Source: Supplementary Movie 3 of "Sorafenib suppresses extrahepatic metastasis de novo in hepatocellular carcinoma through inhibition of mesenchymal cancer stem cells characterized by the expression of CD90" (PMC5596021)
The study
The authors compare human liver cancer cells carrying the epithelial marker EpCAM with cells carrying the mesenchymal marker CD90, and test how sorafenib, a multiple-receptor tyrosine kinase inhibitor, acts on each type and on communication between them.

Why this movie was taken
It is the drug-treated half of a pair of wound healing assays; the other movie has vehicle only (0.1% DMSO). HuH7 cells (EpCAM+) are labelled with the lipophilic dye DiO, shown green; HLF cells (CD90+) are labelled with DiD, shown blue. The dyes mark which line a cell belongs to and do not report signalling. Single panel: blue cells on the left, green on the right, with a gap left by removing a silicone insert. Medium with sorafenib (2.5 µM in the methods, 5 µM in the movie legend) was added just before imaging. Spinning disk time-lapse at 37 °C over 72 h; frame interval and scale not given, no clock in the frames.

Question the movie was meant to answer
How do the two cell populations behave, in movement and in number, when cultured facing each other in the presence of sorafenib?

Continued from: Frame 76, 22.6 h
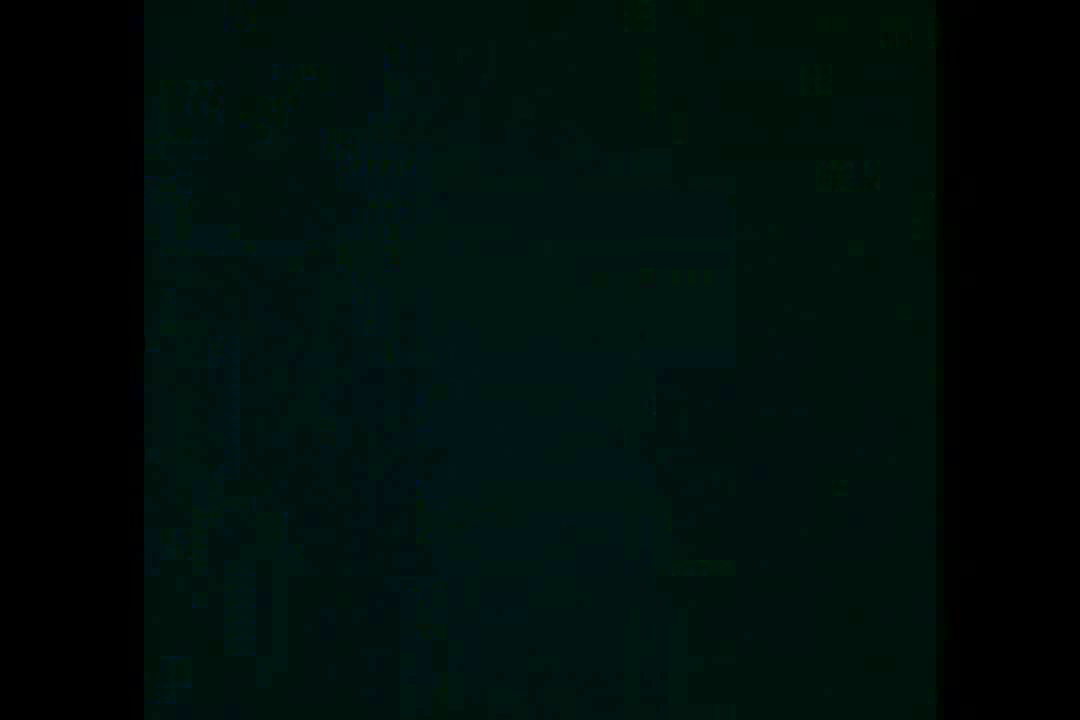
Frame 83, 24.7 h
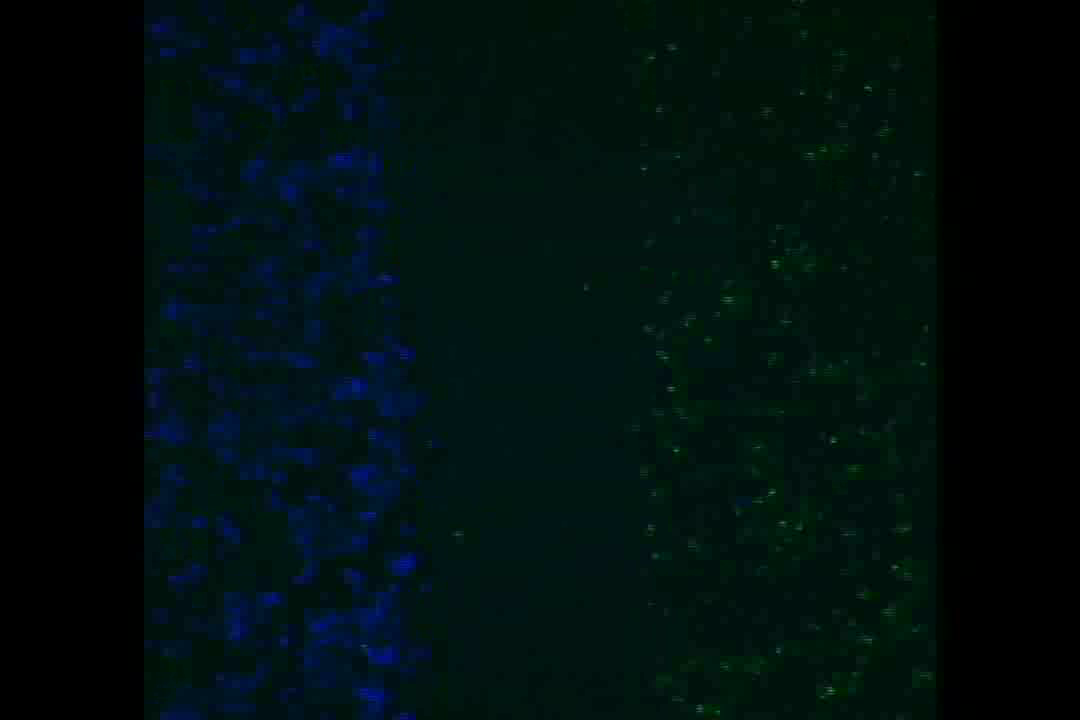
Both populations are still in place on opposite banks, and neither has closed the strip. DiD in the HLF cells and DiO in the HuH7 cells stay absent until about 24.4 h, then return together by 24.7 h, which confirms that the dropout came from imaging. Dead or detached cells would not reappear in two banked layers, and dye already lost from membranes would not return this fast.

The HLF front remains ragged and its layer open, with no cells streaming into the gap. The stray DiO-positive objects are again in the strip, and the small DiD-positive object is still among the HuH7 cells, so the stray cells or fragments stayed attached too. Faint DiO lies just ahead of the middle of the HuH7 edge, probably the cell that had paused there, but the coarse, dim image cannot show whether it moved. For the same reason, dimmer dye here is not evidence of HLF retraction or of fewer cells.

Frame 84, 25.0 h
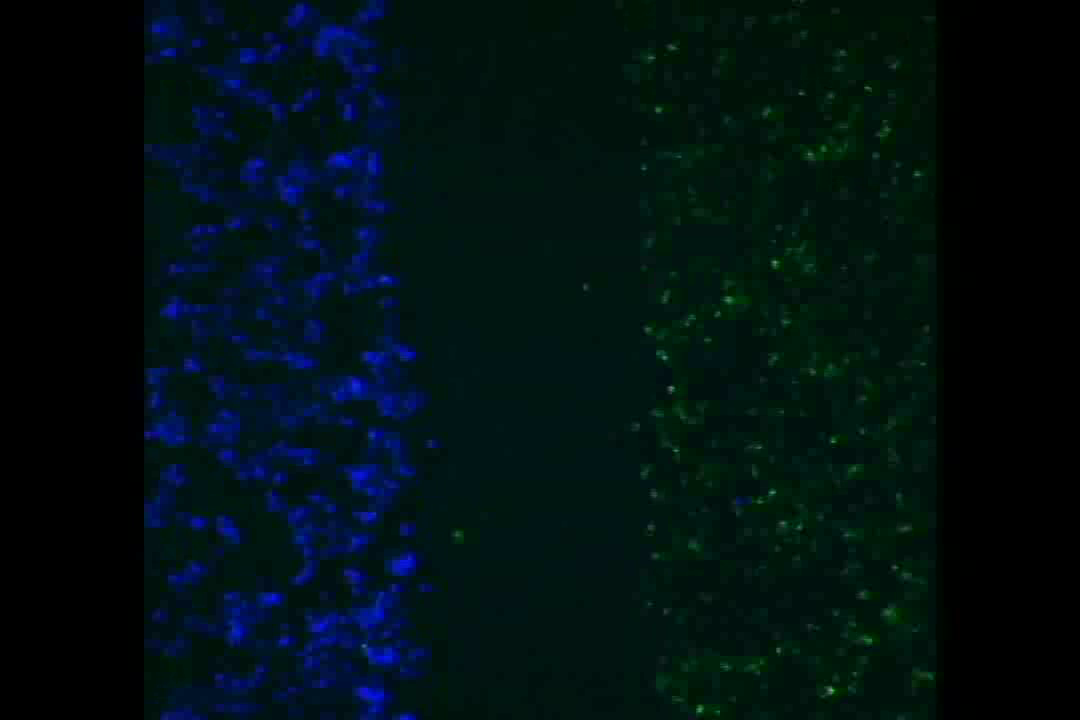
Neither population moves or changes in number over these twenty minutes, but the recovering signal allows a firmer reading of the cells after the dropout. DiD and DiO strengthen together in both layers without shifting position, so this is still image recovery, not dye uptake or growth. The HLF front is again resolved as separate DiD-bright clusters, with the isolated foremost body still just ahead of its neighbours and the spaces behind still open. These cells have therefore made no advance in about a day and have not filled their own layer. That is not simply slow baseline behaviour: by a similar stage of the vehicle movie, HLF cells have filled much of their open space and moved forward by about a twentieth of the gap. The contrast fits less spreading and motility under sorafenib, with one field per condition.

The DiO punctum ahead of the middle of the HuH7 edge is clear again and stays put, probably marking the cell that had paused. The rest of the HuH7 edge holds its line, so no collective advance has followed it.

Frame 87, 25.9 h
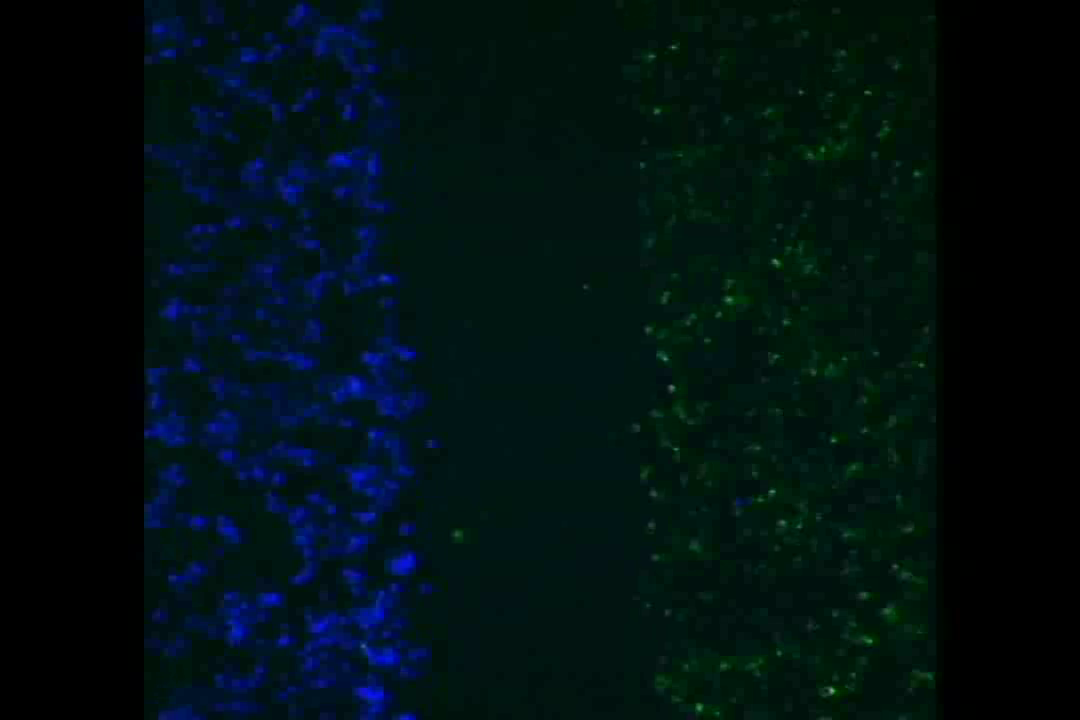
Neither population visibly advances or changes in number over this hour, but the view is still poor: DiD and DiO have stopped rising for the moment at well below their level before the dropout. Only the brightest parts of the cells can therefore be followed. The foremost HLF body, the clusters behind it and the larger spaces between them keep their places, so there is no sign of CD90+ cells entering the strip or filling room inside their own layer. DiD in some clusters is marginally fainter without a shift in their borders, so this is not evidence of retraction or loss.

The DiO punctum ahead of the middle of the HuH7 edge also stays put. At its earlier pace, that cell would have moved only about one percent of the gap, so a continued pause cannot be told from very slow crawling. A faint DiO spot just ahead of the lower HuH7 edge becomes visible again by about 25.6 h. A spot lay there before the dropout, so it is probably label returning to view, not a second cell moving out.

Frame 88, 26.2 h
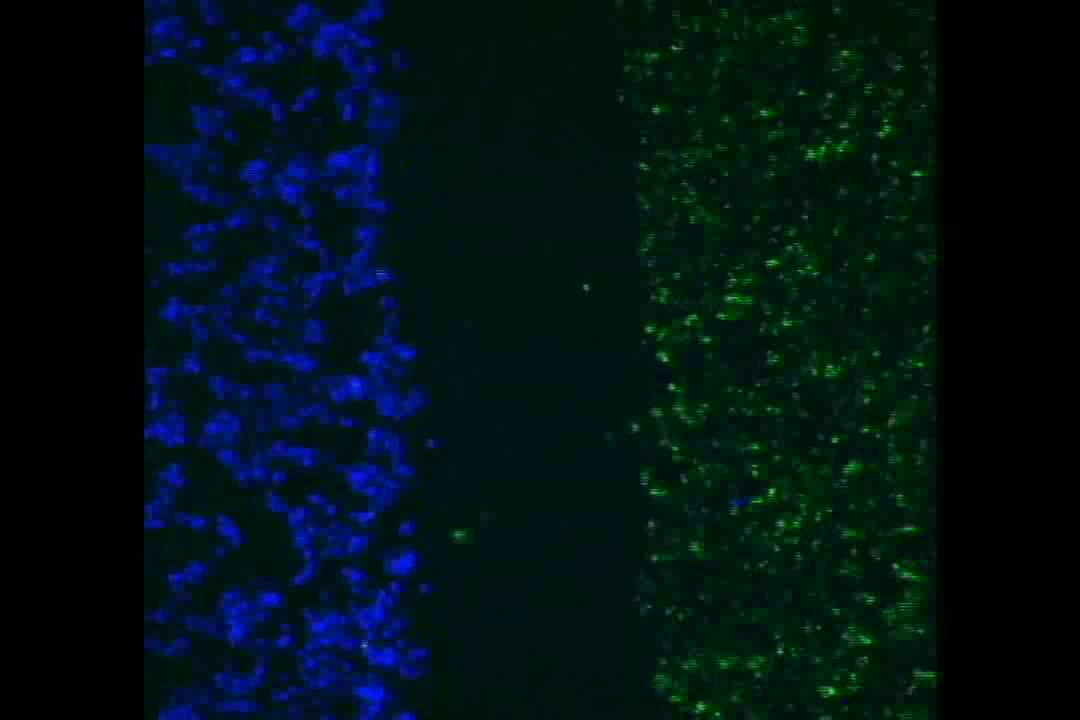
Neither population has moved or grown in these twenty minutes; more of the cells already there has become visible. DiD in the HLF clusters and DiO in the HuH7 puncta strengthen together across both layers, while the foremost HLF body and the stray DiO-positive objects in the strip stay put. Two different lines would not gain membrane dye at once, so this is image recovery.

The HLF clusters regain breadth around the same spaces, so dim cell margins had dropped from view in the preceding hours. This says nothing against the gradual retraction of the first 15 h, because the spaces opened then remain open. The HuH7 sheet shows many more puncta, including along its upper edge, where DiO already lay before the dropout. They reappear too abruptly for crawling and mark no new outward step. The paused HuH7 cell's punctum holds its place, and a faint spot ahead of it could be its leading label.

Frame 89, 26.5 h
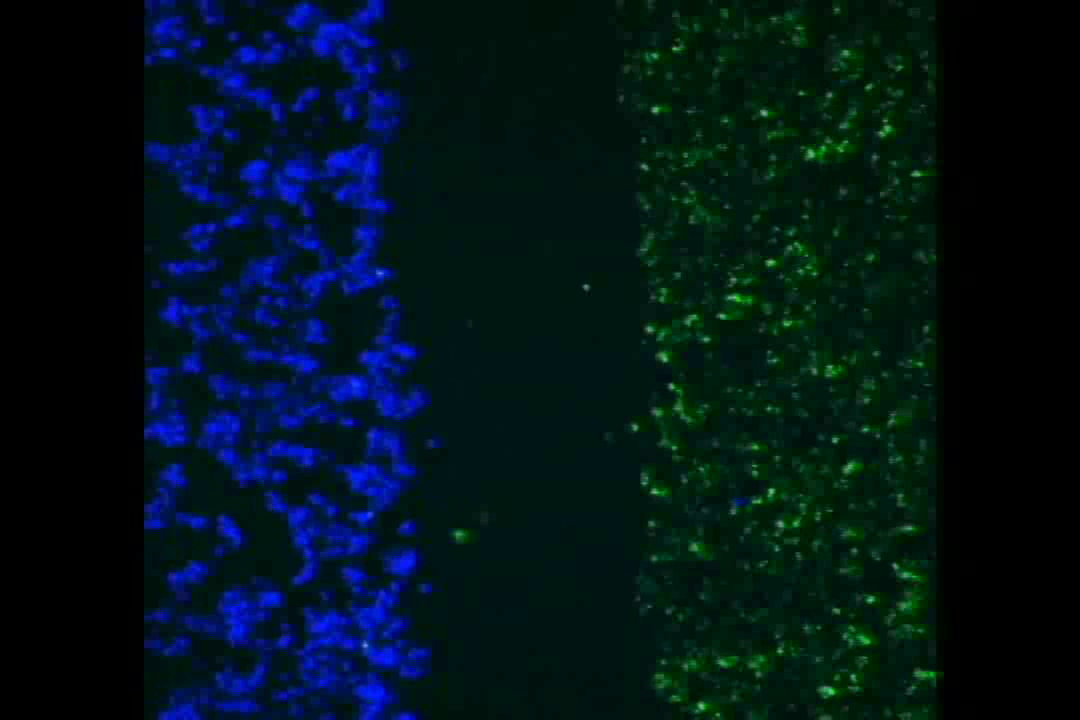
Neither population moved or changed in number over these twenty minutes. DiD in the HLF layer and DiO in the HuH7 layer sharpen and brighten a little more, with every cluster and punctum in its old place, so this is still the image recovering rather than dye uptake or growth.

The HLF clusters now resolve into more continuous strands around the same open spaces, and the foremost body still lies just ahead of the front. With brightness almost restored, the spaces are at least as wide as before the dropout and much wider than at the start. That upholds the earlier retraction: the cells drew in during the first day and have not spread back, consistent with restrained spreading under sorafenib.

The HuH7 puncta along the upper edge persist without moving outward, as expected of cells that were there all along. The paused HuH7 cell's punctum and the faint spot ahead of it also keep their spacing. That spot is therefore a real labelled object, but it could be the cell's leading label or a separate fragment; only their moving together would tell.

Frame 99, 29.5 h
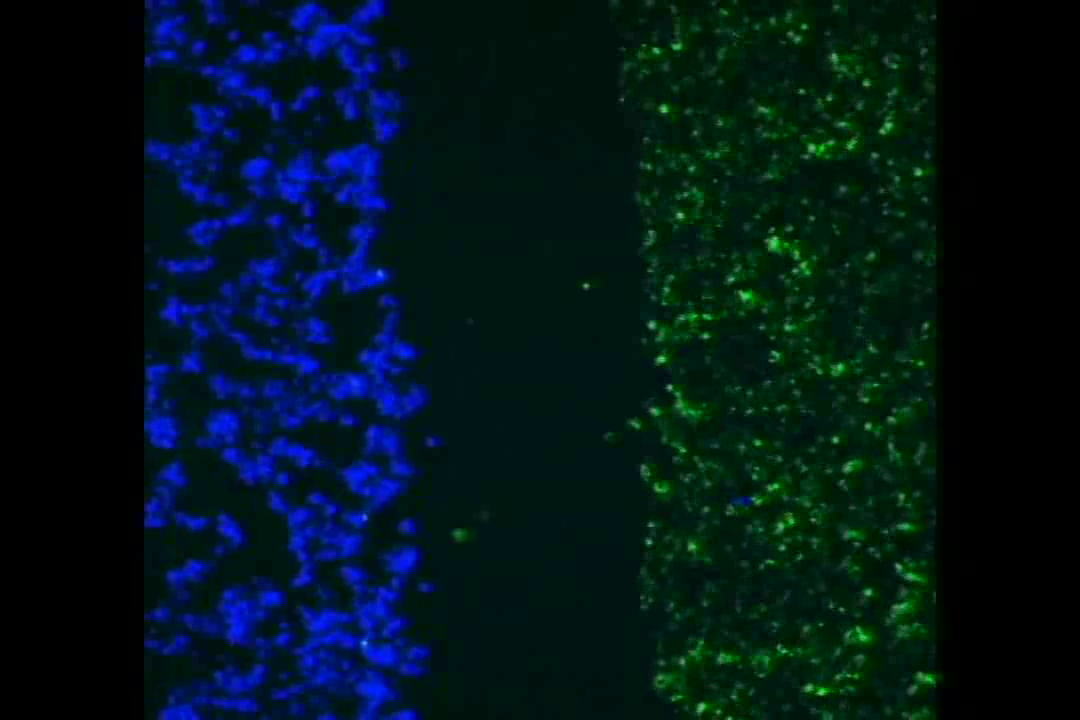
The two lines now differ clearly in activity: HuH7 cells keep rearranging inside their sheet, while HLF cells have become almost frozen. Several bright DiO groups in the middle of the HuH7 layer shift and change shape over these three hours, far more than the small common drift of the stray objects in the strip, so this is real vesicle traffic or cell jostling. Sorafenib reaches both lines, so HuH7 cells retain internal activity, close to that seen with vehicle, without turning it into advance of the sheet.

The HuH7 cell ahead of the edge is now more convincingly stalled. Its earlier pace would have carried it about three percent of the gap, yet its punctum and the faint spot in front make no outward gain. With neither moving, their link stays unresolved.

The HLF front keeps its foremost cells. Its clusters neither narrow nor spread once the image has recovered, and there is no clear cell loss or gain. HLF cells on vehicle are still changing shape at a similar stage, so this stillness is not their normal state here. Quiescence, strong drug sensitivity or poor health could explain it.

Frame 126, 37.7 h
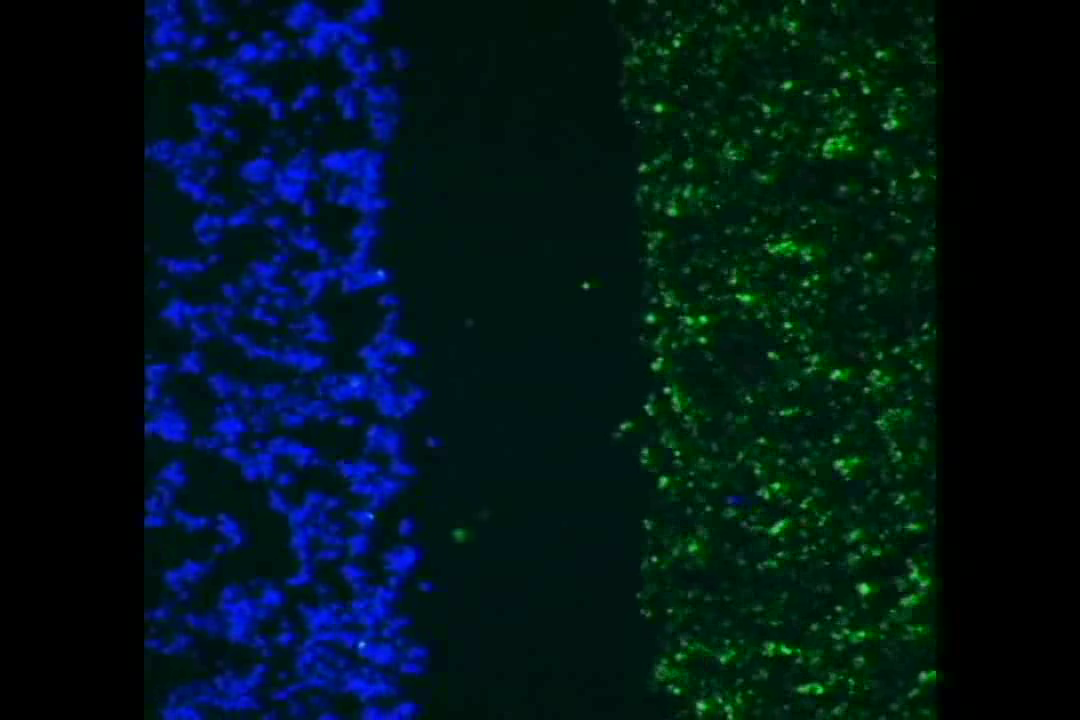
The HuH7 cell at the edge is moving again, but without pushing its foremost label farther out. Its bright DiO punctum advances by roughly 4% of the gap, mostly between 30.7 and 33.7 h, while the faint spot ahead slips back toward it, until the two nearly touch by 37.7 h. Nearby stray objects hold almost still, so this is not drift. A rear drawing forward as an extended tip retracts, probably by actomyosin contraction, would fit one cell shortening; a cell meeting a separate labelled fragment remains possible. The stall I described at 29.5 h was therefore a pause.

DiO groups deeper in the HuH7 sheet keep reshaping, yet its edge does not advance, so internal motion still yields no collective migration.

HLF cells keep their front and leave internal spaces unfilled. The clusters hold their overall extent, with only small changes of shape, and one DiO-positive speck shifts within the layer, so the cells or their contents are not completely arrested. Neither line shows clear growth or loss.

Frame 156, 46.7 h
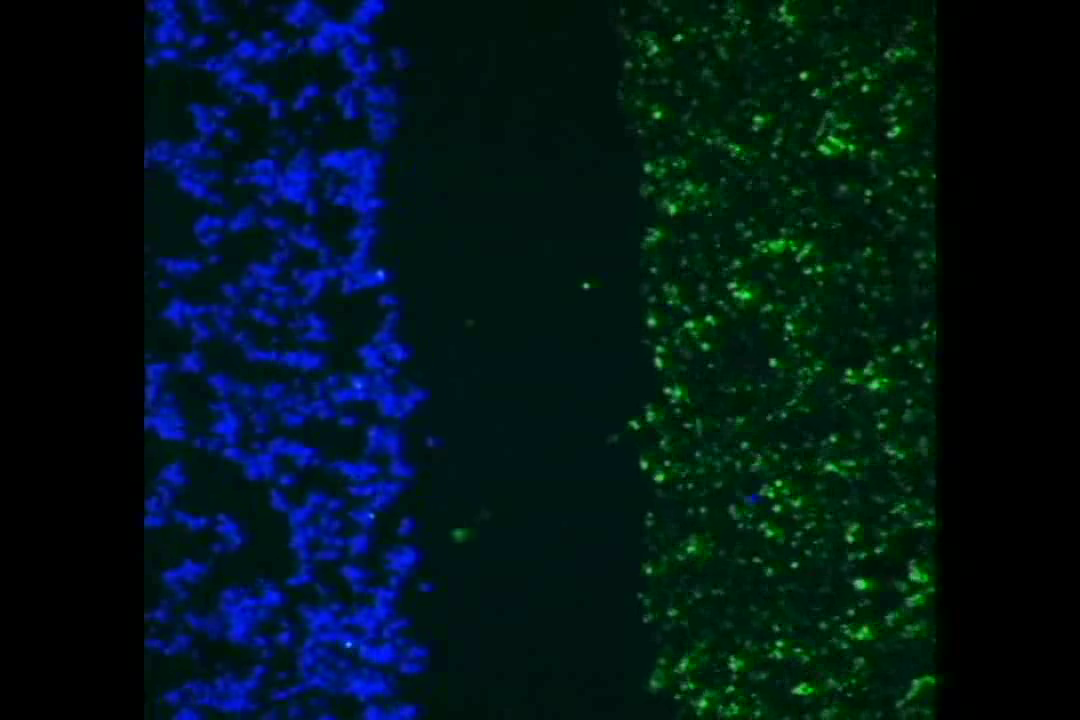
HuH7 cells go on rearranging without their sheet advancing, and the excursion at its edge is partly reversing. The bright DiO punctum draws back toward the sheet by roughly 4% of the gap, in steps by 39.2 h and again after 43.7 h, while the faint spot ahead edges outward a little less after 43.7 h, and the stray objects in the strip hold still. This weakens my reading of one cell shortening forward. A cell re-extending its tip while staying tethered to its neighbours could fit, as could two separately moving objects.

Deeper in, the DiD-positive object shifts farther into the HuH7 sheet, perhaps carried by jostling neighbours or crawling if it is a stray HLF cell.

HLF cells still hold their front and leave their spaces open. A DiO-positive speck jumps back from the front between 42.2 and 43.7 h while the DiD-bright clusters around it barely move, so it probably reflects displaced debris or an internalised fragment rather than local contraction. Neither line clearly grows or shrinks.

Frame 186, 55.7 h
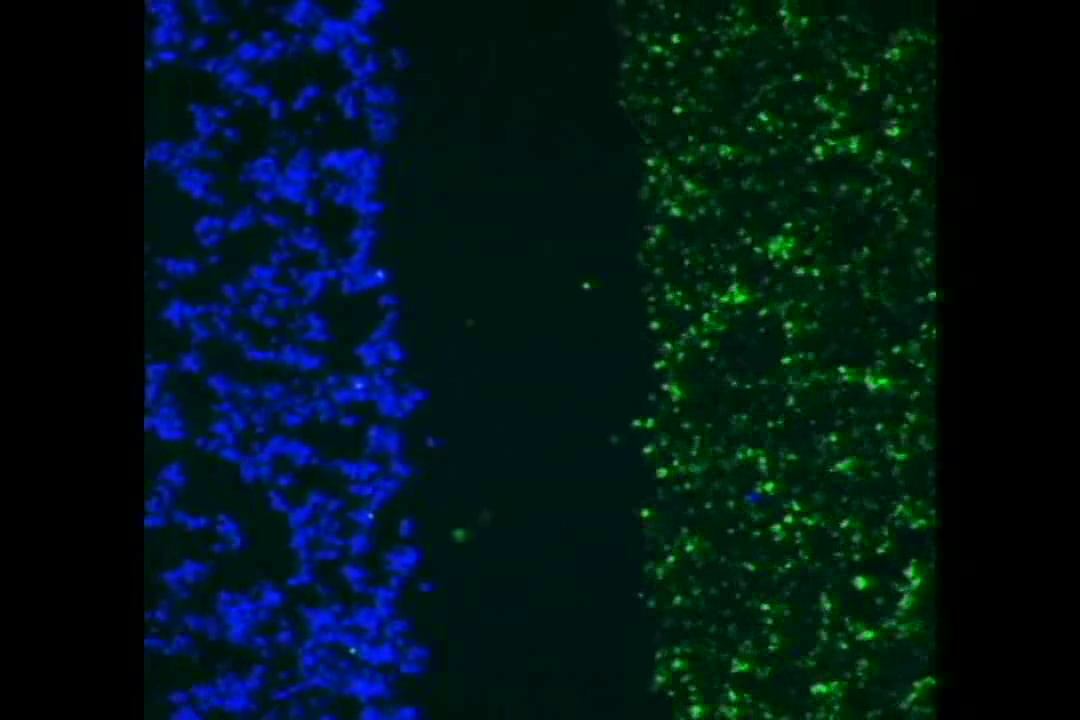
HuH7 cells keep reorganising inside their sheet but gain no ground, and the activity at its edge has settled. Over nine hours a curved DiO group in the mid-sheet gathers into a compact one, and another deep in the lower sheet draws into a longer row, while the stray objects in the strip hold still. This fits cells shifting against neighbours or vesicles regrouping. The bright DiO punctum and the faint spot ahead of it only fluctuate, so the withdrawal I described at 46.7 h has not continued, and their link stays unresolved.

The DiD-positive object among the HuH7 cells has also stopped, although DiO puncta beside it rearrange. Jostling alone therefore need not carry it along.

HLF cells keep their front and leave internal spaces open; only a DiO-positive speck creeps slightly. Their persistent attachment argues against mass loss, but probably reflects either drug-restrained motility or poor health, which DiD cannot distinguish. Neither line shows clear expansion.

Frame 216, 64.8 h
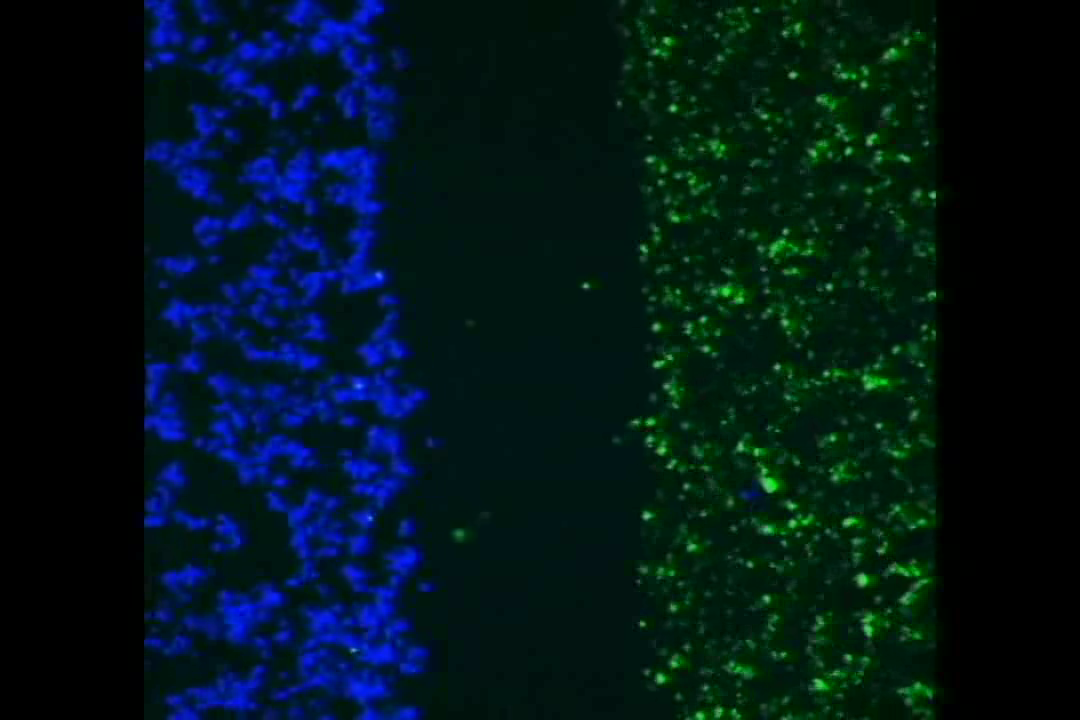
A HuH7 cell deep in the sheet has probably rounded up, or a loose labelled cell has settled there, while neither front advances. Between 59.9 and 60.3 h, the small DiO patch beside the DiD-positive object gives way to a compact body about three times its area, which persists to 64.8 h. Puncta lying alongside link up with it into a short chain by about 61.5 h, so one elongated cell with unevenly held dye is also possible. Vesicle traffic alone would rarely gather so much label so abruptly. Normal mitotic rounding usually lasts about an hour, and no daughters are seen, so mitotic delay, a dying rounded cell or a settled one fits better. The DiD-positive object beside it barely moves, so nothing shows that the two cells interact.

Elsewhere, HuH7 groups keep loosening and regrouping, including the compact mid-sheet group, so that compaction was reversible. The punctum and faint spot at the edge hold nearly still.

HLF cells keep their front and open spaces, nearly motionless. With vehicle, by contrast, HLF cells keep changing shape and both fronts keep creeping inward at this stage, which supports restraint by sorafenib.

